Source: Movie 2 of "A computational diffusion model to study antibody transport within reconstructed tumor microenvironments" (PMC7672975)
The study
The authors grow human lung cancer cell spheroids (NCI-H157) together with human dermal fibroblasts inside alginate capsules about 700 µm wide, kept for 2 weeks in stirred culture. They expose the capsules to a fluorescent antibody, film it by light sheet microscopy, and use the recordings to calibrate a computer model of antibody transport.

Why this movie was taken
It is the experimental recording of one capsule, shown as its single central plane, taken from a 3D stack of 235 planes 3 µm apart. The capsule was immersed in medium with 13 µg/mL PE-labelled anti-CD44 antibody and loaded into a tube in the microscope. CD44 is reported in both cell types. One greyscale panel shows fluorescence excited at 561 nm; brightness reports the antibody, plus any autofluorescence. One stack every 2 min for about 3 h; the printed clock reads hours:minutes, 00:00 to 02:58. Acquired pixel size 0.65 µm; no scale bar visible in the frames supplied.

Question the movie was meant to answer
Where in the capsule section does antibody fluorescence appear, when, and how does it change over time?

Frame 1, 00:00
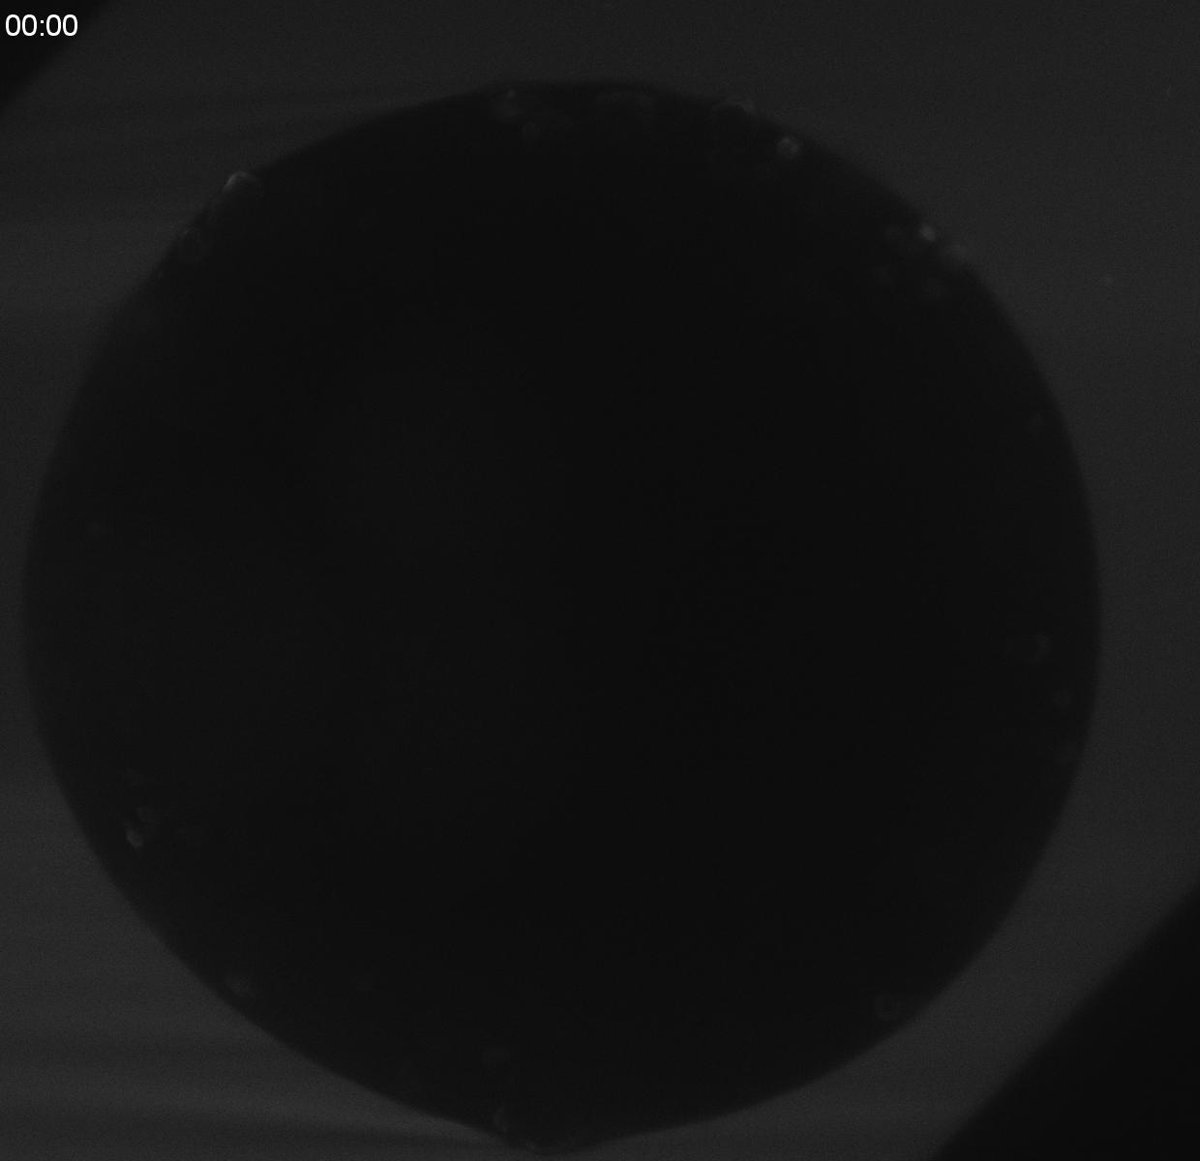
The system is a small tumour model: NCI-H157 lung cancer cells, grown as spheroids, share an alginate capsule with dermal fibroblasts, which in such co-cultures typically deposit collagen and other matrix around the tumour cells. Both cell types carry CD44, a surface receptor for hyaluronan. With no vessels to deliver it, the antibody must diffuse inward through gel, matrix and the gaps between cells, and each CD44 it meets can capture it. PE adds roughly 240 kDa to a 150 kDa IgG, so this probe should move more slowly than bare antibody. The experiment tests how diffusion and binding together set where and when cells become labelled.

At clock zero the antibody is still mostly outside: the medium glows, while the capsule interior is dark up to a sharp edge, so the gel has not equilibrated with the bath. Only scattered cells at or just beneath the rim stand out, some as faint rings, as expected for antibody on the plasma membrane; they probably bound it between immersion and the first stack. The dark interior is not empty. At least three rounded bodies, roughly 150–200 µm across, glow barely above the gel: one reaches close to the capsule edge on one flank and two lie deeper. Their size suggests large spheroids, and so early a glow so deep is more likely autofluorescence or scattered light than antibody.

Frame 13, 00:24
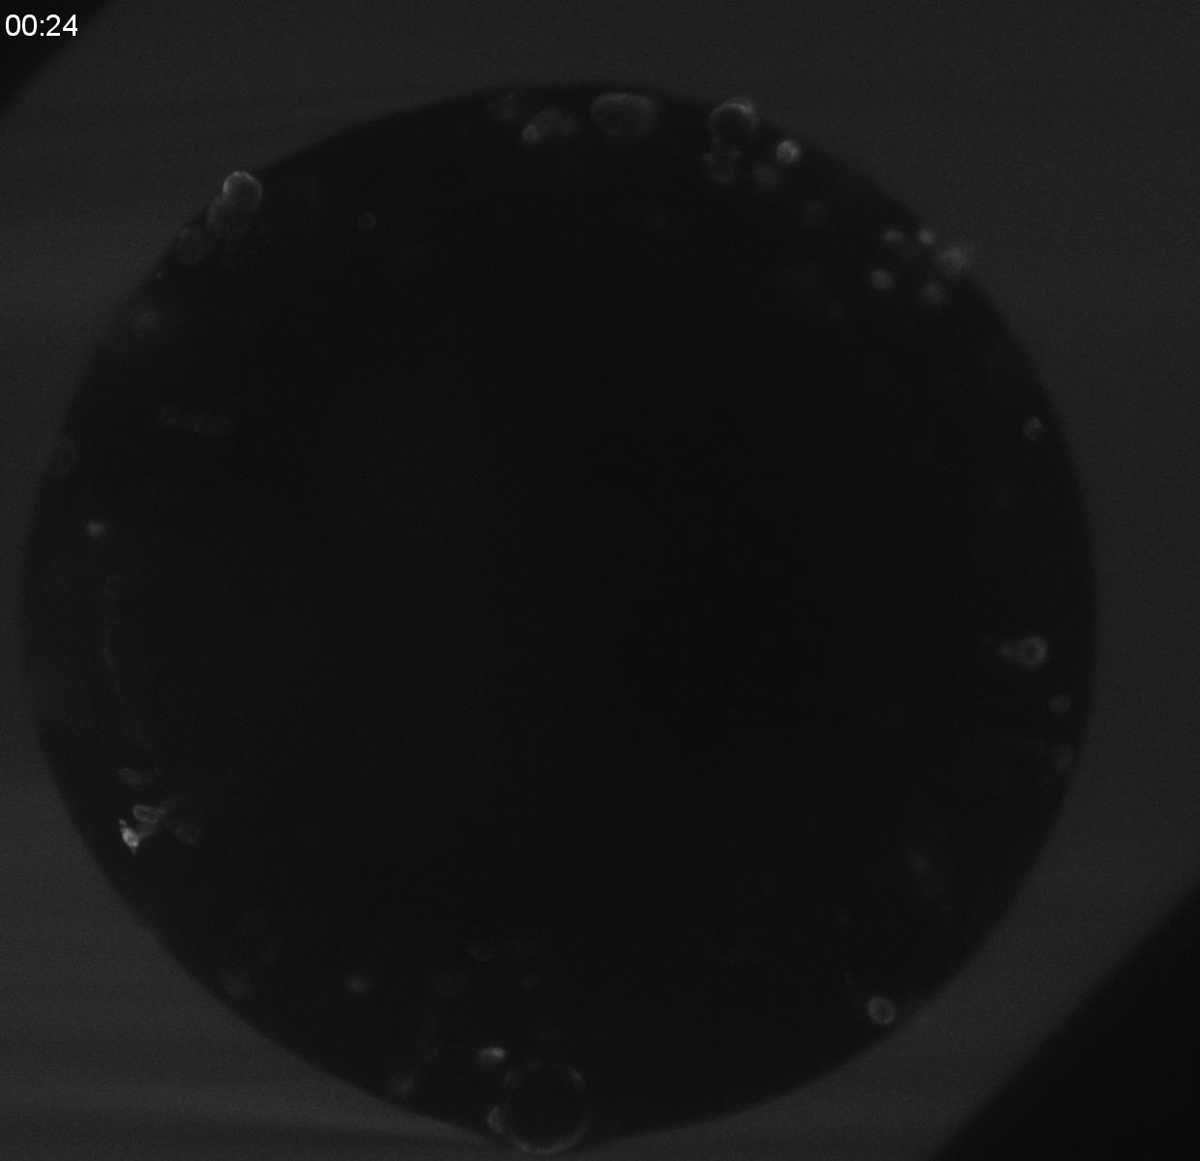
Antibody is now crossing the capsule edge and being captured by CD44 on the outermost cells. The same cells brighten steadily in place, and many come to outshine the medium, so they are concentrating antibody; autofluorescence alone would not rise this way. Cells at the rim light up within the first minutes, while fainter ones roughly 60–130 µm deeper emerge mostly after about 12 minutes, the order expected for inward diffusion. Single cells show membrane rings, and a cluster about 55 µm wide, probably a spheroid, is labelled only around its outline: its outer cells bind antibody first, and its interior remains unlabelled. A thin labelled strand follows the outward side of the large flank body that glowed faintly at the start, so it more probably marks that body's surface, or a cell stretched over it, than a free fibroblast process.

The gel between cells stays dark with a sharp edge, although cells 100 µm inside it are already labelled. My earlier reading of simple non-equilibration now looks incomplete: antibody has clearly passed through the alginate, yet little accumulates in it, so the gel probably partly excludes this large conjugate, with binding removing some of what enters.

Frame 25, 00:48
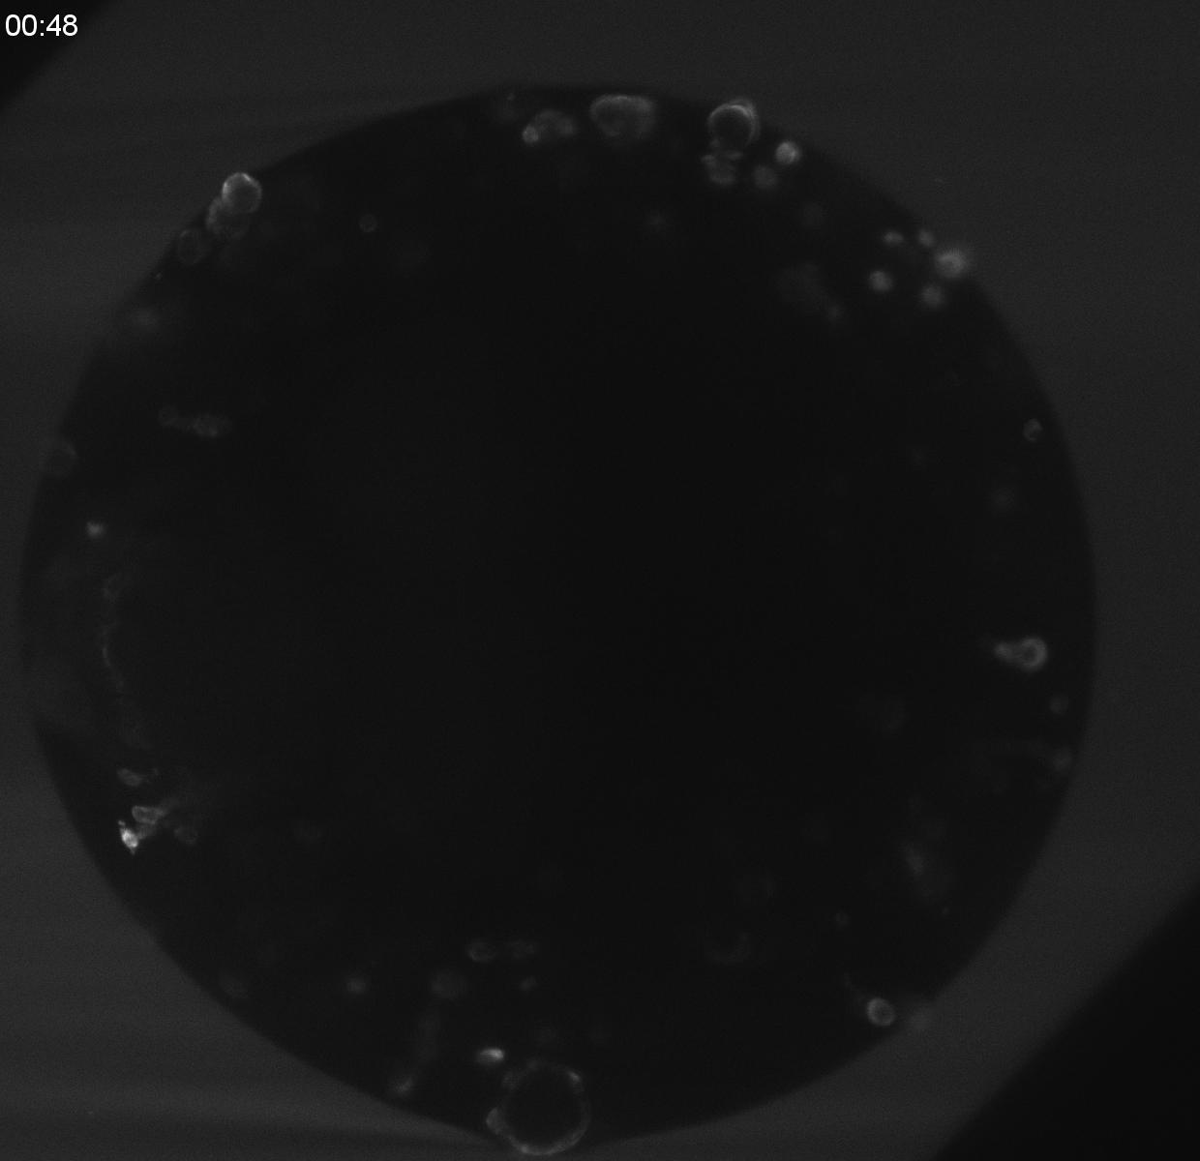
CD44-bearing cells behind the rim now capture antibody in earnest, so the labelled zone both fills in and deepens slightly. Cells and small clusters that were barely visible at 00:24 brighten gradually where they sit, with no sudden step, as expected for slow arrival and accumulation on CD44. Several bodies 105–130 µm in first rise clearly in this interval, and the weakest new spots lie about 150 µm in or slightly deeper. Meanwhile a few small, single-cell-sized spots at the very edge have almost stopped gaining, although larger rim bodies climb steadily; single cells may already be near saturation of their accessible CD44.

Along the flank strand, cell-sized outlines appear and a diffuse glow builds between it and the capsule edge, so the large body there seems to carry an outer layer that binds antibody.

The 55 µm rim cluster, probably a spheroid, still carries antibody only as a shell. Its surface CD44 may be trapping antibody before it penetrates (a "binding-site barrier"), but tight packing or a hollow centre would look the same. Elsewhere the gel remains darker than the medium with a sharp boundary, which supports partial exclusion of the conjugate.

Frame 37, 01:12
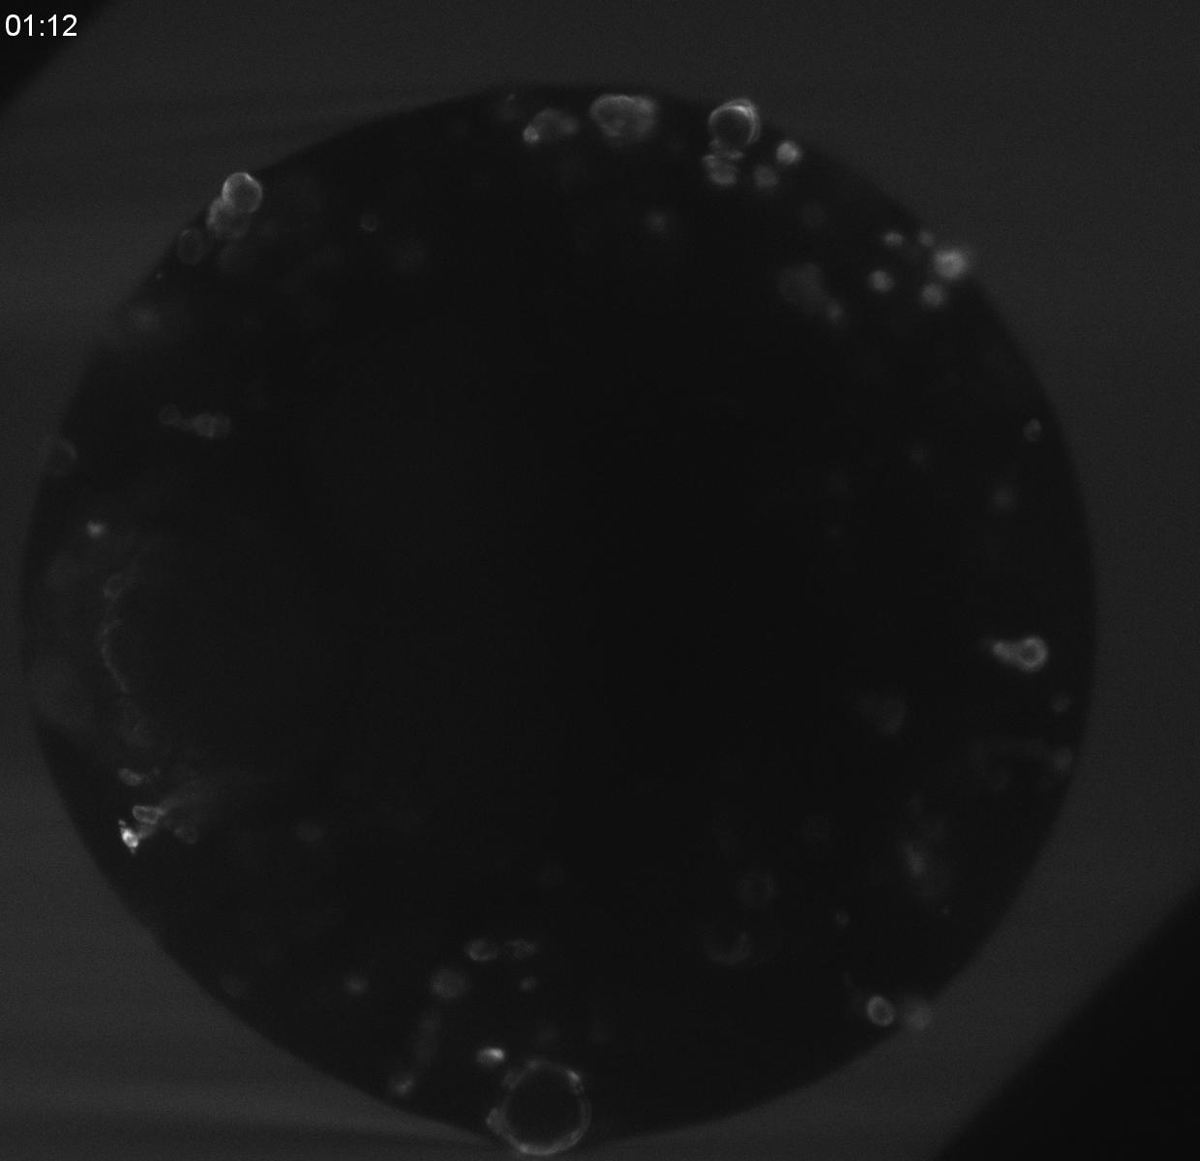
Antibody keeps reaching CD44 at every depth, and uptake now depends on what kind of structure meets it. The largest absolute gains are still at the rim, in multicellular bodies: the 55 µm shell and the bright rings and clumps near it in size each brighten by roughly a third to two thirds. Single-cell-sized spots at the same depth gain little or nothing, so their accessible CD44 may be nearing saturation, or new binding may be offset by internalisation and bleaching. Larger bodies have more CD44 to fill and packed cells that antibody reaches late.

Behind the rim the proportional gains are greater still. The cluster set back from the rim group fills out into a rounded, multicellular outline at nearly double its earlier brightness, and several faint cells and rings on the opposite side become distinct. Very faint spots now lie about 150–165 µm in, with the weakest traces possibly deeper.

The 55 µm shell is brighter and more continuous, yet its interior stays dark. That still fits surface trapping, but a hollow or cell-poor centre remains possible. The gel next to the rim has barely brightened further, as partial exclusion would predict.

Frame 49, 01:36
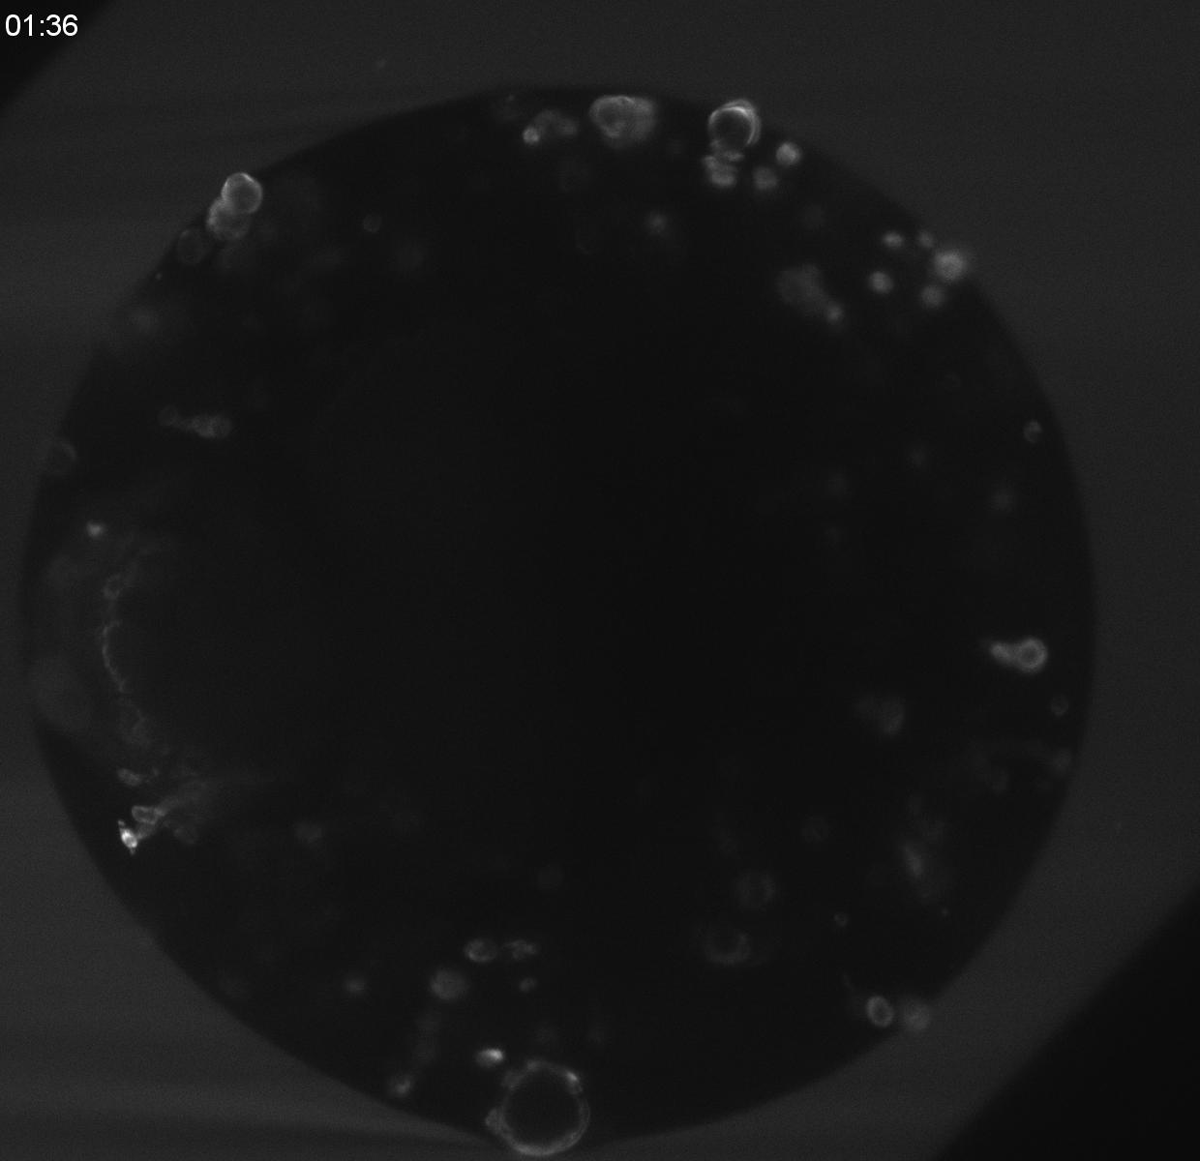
Antibody capture has split by the size of the structure more than by its position. Single-cell-sized spots along the rim have nearly stopped gaining, so their accessible CD44 is probably near saturation, or binding is balanced by internalisation and PE bleaching. The multicellular bodies beside them keep loading: the 55 µm shell, the large bright rings and the clump beneath one of them all gain about a fifth to two fifths in this interval. The bath can therefore still deliver antibody to the rim.

On the flank, the strand becomes more continuous and more cell-like outlines appear along it, with haze filling the zone out to the capsule edge. It curves parallel to that edge and has little label on its inner side, which favours the labelled outward face of the large body over one fibroblast process.

Deeper, spots about 150–165 µm in roughly double, and the first weak traces of bodies 175 µm or more from the edge rise above the background. A barely detectable line also begins to follow the outward side of one of the deep rounded bodies seen at the start. No distinct label marks the centre, the shell has not filled inward, and away from the flank the gel boundary stays sharp.

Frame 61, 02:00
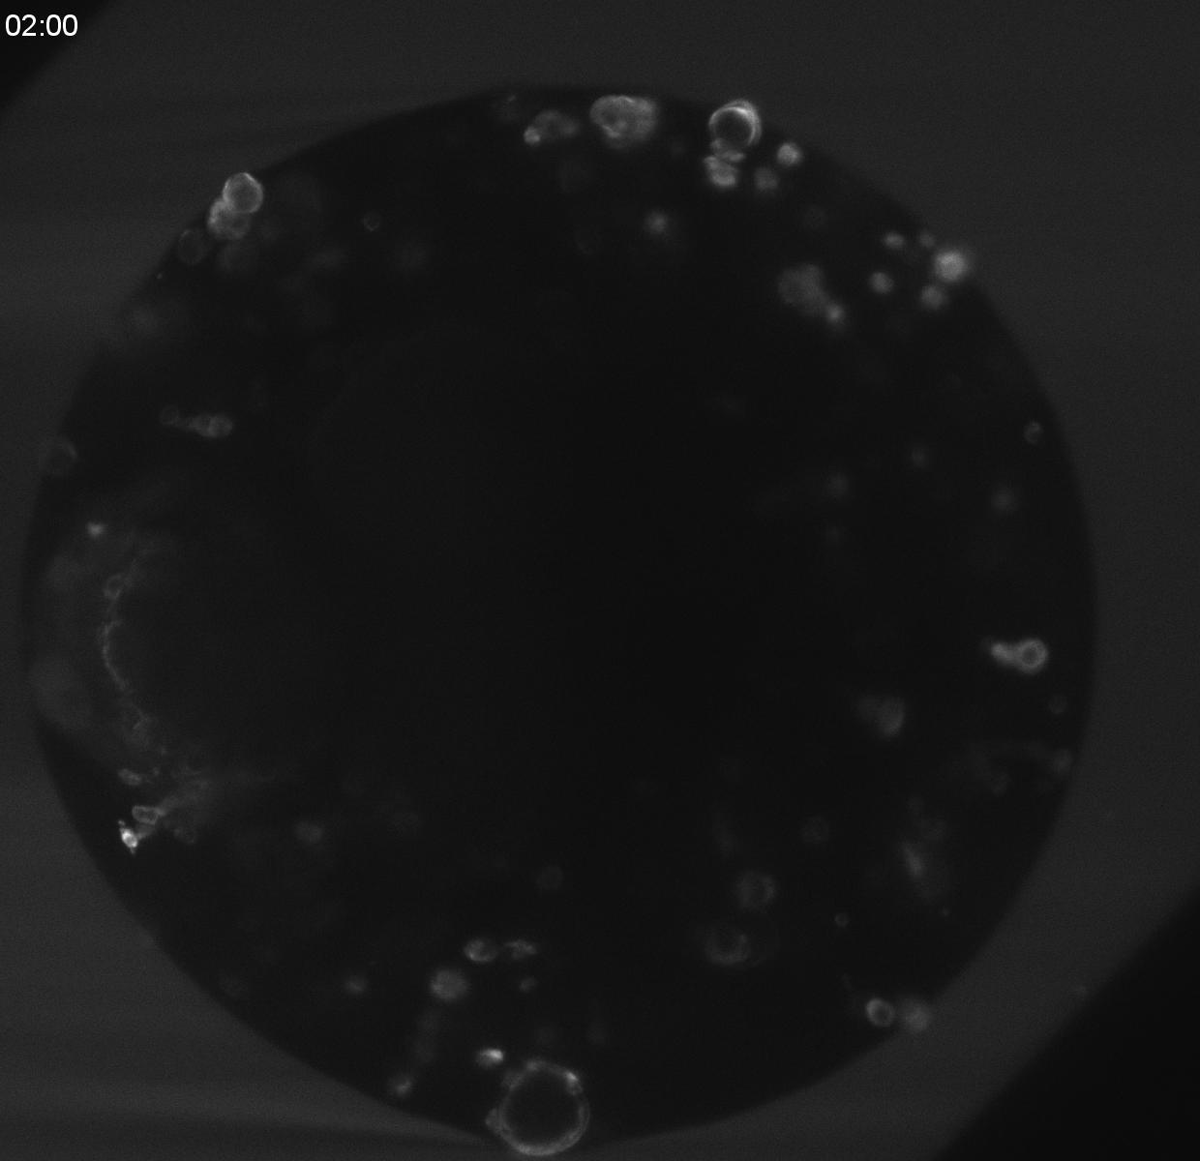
Antibody supply continues throughout the outer half of the capsule, and the split set by 01:36 is reinforced. Multicellular rim bodies keep gaining, by roughly a tenth to a third, while single-cell-sized rim spots stay nearly constant, consistent with CD44 near saturation or with binding balanced by internalisation and bleaching. The cluster behind the rim group gains about a third, as does a rounded body on the opposite flank. Spots about 150 µm in gain more than half, and an elongated body and a short streak 175–190 µm from the edge become discernible. They may be stretched fibroblasts or edges of cell masses. The labelled zone is still deepening, cell by cell rather than as a smooth front.

On the flank, the layer between the curved strand and the capsule edge now matches or slightly exceeds the medium, so it must be concentrating antibody rather than merely letting it in. A coat of cells or matrix around a large spheroid would do this; in other alginate capsules, confined fibroblasts wrap cancer spheroids (PMC10869726). Out-of-focus label probably adds to the haze.

The 55 µm shell remains dark inside after two hours. Elsewhere the gel boundary stays sharp, and persistent exclusion of the conjugate would keep delivery to deeper cells slow.

